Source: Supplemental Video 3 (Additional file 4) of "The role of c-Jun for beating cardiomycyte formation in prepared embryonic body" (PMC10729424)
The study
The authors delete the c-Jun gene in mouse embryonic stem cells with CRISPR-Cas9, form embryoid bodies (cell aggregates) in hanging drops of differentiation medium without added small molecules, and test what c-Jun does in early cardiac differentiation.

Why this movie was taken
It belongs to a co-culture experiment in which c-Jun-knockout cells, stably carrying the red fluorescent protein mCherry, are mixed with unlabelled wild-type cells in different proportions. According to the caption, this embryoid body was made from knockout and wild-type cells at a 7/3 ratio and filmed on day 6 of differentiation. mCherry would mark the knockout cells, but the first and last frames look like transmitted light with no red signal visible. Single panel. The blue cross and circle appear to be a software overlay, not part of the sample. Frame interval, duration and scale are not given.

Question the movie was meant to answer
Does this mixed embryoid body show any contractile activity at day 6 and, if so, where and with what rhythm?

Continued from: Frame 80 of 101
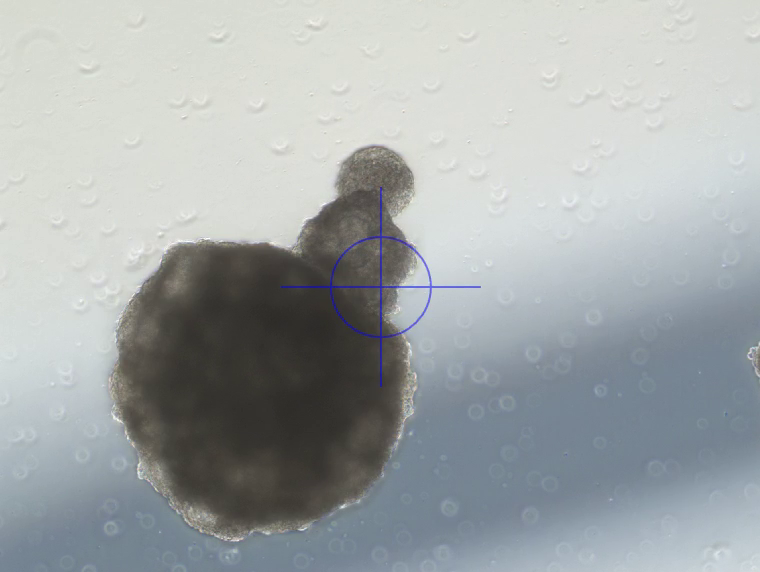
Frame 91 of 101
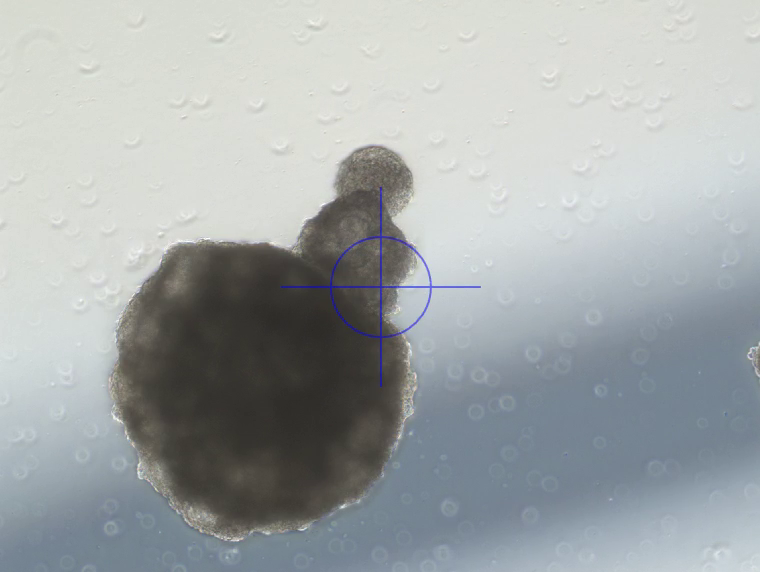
The beating cells in the lobe contract for the sixth time. The cap rests through frame 89, starts moving at frame 90 and reaches full displacement toward the core's side by frame 91. The upper lobe bends with it, while the core's rim, the notch and the surroundings hold still.

This long rest followed by a quick shift again fits pacemaker-like cells drifting to threshold and then triggering brief sarcomere shortening. The onset comes about 17 frames after the last, as expected. The first two intervals were about 16 frames and the last three about 17–18, so the pacemaker may have slowed slightly, but a change of one frame is close to the timing precision. The direction and size of the swing are unchanged, pointing to the same group of cells on every beat. The return is still to come, and the core shows no contraction.

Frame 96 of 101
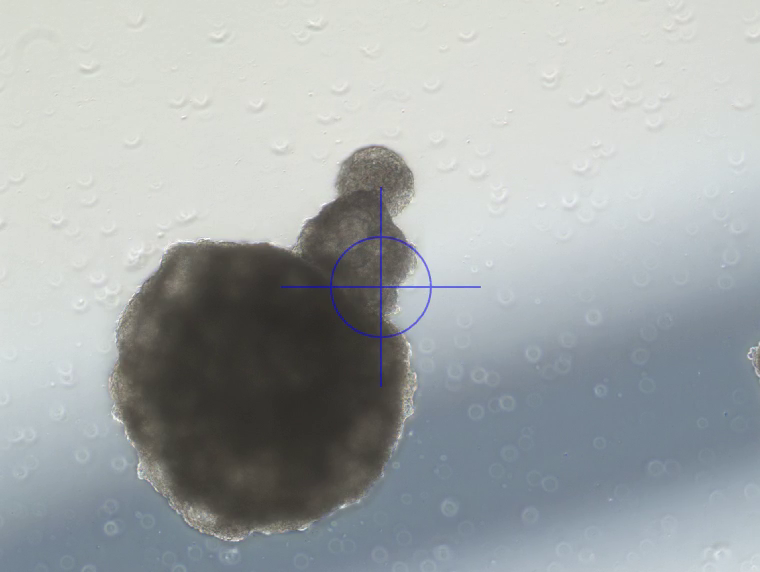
The beating cells in the upper lobe or neck relax, ending the sixth contraction. The cap holds near full displacement at frames 91–92, eases back from frame 93 and is home by frame 96, while the core's rim, the notch and the surroundings stay still. The upper lobe and its far flank unbend over the same frames.

This return takes about four frames, slower than the last one but similar to the first, and fits calcium clearance, myosin release and elastic recoil in the neck. Six similar out-and-back swings at roughly 16–18 frames make slow, regular, local beating the clear explanation; regular fluid motion would not bend the lobe while leaving nearby specks and the lobe's base in place. The next pull would fall after the movie ends, so the rhythm cannot be tested again. The core shows no contraction, and the genotype of the active cells remains unknown.

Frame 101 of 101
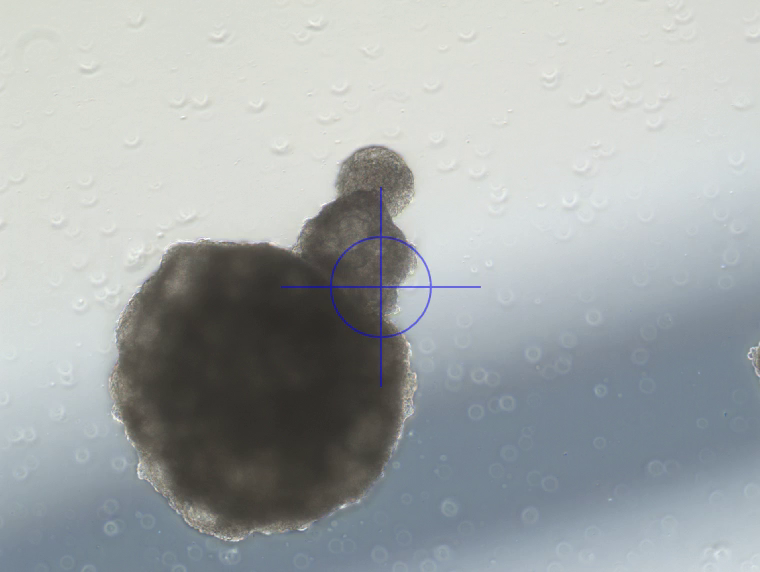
The beating cells in the lobe are at rest as the movie ends. From frame 96 to 101 the cap, its neck and the notch hold their positions, and the core's rim is still. The cap has come back to its resting place after the sixth beat, and the next pull would be due near frames 107–108.

The movie therefore shows a small, regular contraction of the upper lobe and neck, six beats with onsets about 16–18 frames apart, while the lobe's base and the core stay still. The unknown frame interval rules out a rate in beats per minute. Cardiomyocytes are the likely source, although no muscle marker or calcium signal is shown.

Beating may stay local because only the lobe contains enough coupled cardiomyocytes, or because the thick core damps any force inside it. One aggregate, with its genotypes indistinguishable, cannot tell whether knockout or wild-type cells beat; calcium imaging together with mCherry would help to separate these possibilities.

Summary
This embryoid body mixes c-Jun-knockout and wild-type mouse embryonic stem cells, some of which could become cardiomyocytes by day 6. In such tissue, pacemaker-like cells depolarise spontaneously, gap junctions spread the excitation, and calcium triggers sarcomere shortening; relaxation follows as calcium is cleared. The movie shows only tissue displacement, not these steps.

The aggregate has a dense core joined to a thinner lobe with a translucent cap. The upper lobe and neck bend six times, swinging the cap toward the core's side. Pulls begin near frames 6, 22, 38, 56, 73 and 90, are fullest near 8, 25, 40, 57, 75 and 91–92, and are mostly reversed by 13, 28, 45, 61, 78 and 96. Each swing moves the cap about 1.5 percent of its width, far above its jitter at rest. The pull takes one to three frames, the return usually longer, and rest fills about three quarters of the cycle. The cap turns nearly as a rigid body, so it is probably a passenger. The core's rim, the lobe's base and nearby specks do not move in step.

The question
Yes: this mixed embryoid body contracts at day 6. The activity is small and local, in the upper lobe or neck, and regular, with intervals of about 16, 16, 17, 18 and 17 frames. No beat rate follows without the frame interval. The core shows no contraction, although force deep in its opaque tissue could be hidden. In the companion movies, the bulges of the knockout, 9/1 and all-mCherry-knockout bodies also move rhythmically, about every 10, 9 and 13 frames, whereas the wild-type body shows no rhythm in its steady first 70 frames. This supports a contractile bulge as a shared feature of bodies containing knockout cells, but with one body per condition, no visible mCherry and no stated frame rates it does not prove that c-Jun loss causes it or show which cells beat.

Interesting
First, contraction is restricted to the thin lobe. Cardiomyocytes may have formed only there, or deeper force may show only where tissue is thin and flexible. In human embryonic stem cells, c-JUN knockout raised the yield of troponin-T-positive cells (PMC10442936), so knockout cells may be enriched in the lobe; that is a guess. Calcium imaging, then cardiac troponin T staining and mCherry imaging of sections, would locate the active cells and their genotype.

Second, the first two intervals are about 16 frames and the last three about 17–18. The pacemaker may be slowing, perhaps as the dish cools, but the change is close to the one-frame timing precision and confidence is low. Longer, timed recordings at controlled temperature would test it.

Third, the lobe and cap suggest either fusion of smaller aggregates or outgrowth with cavities; the ring-like patch may be a lumen. The companion bulges make outgrowth somewhat more likely, but the origin is not seen. Following aggregates from day 0 would separate fusion from outgrowth, and sections stained for epithelial, endodermal and cardiac markers would identify the tissues.

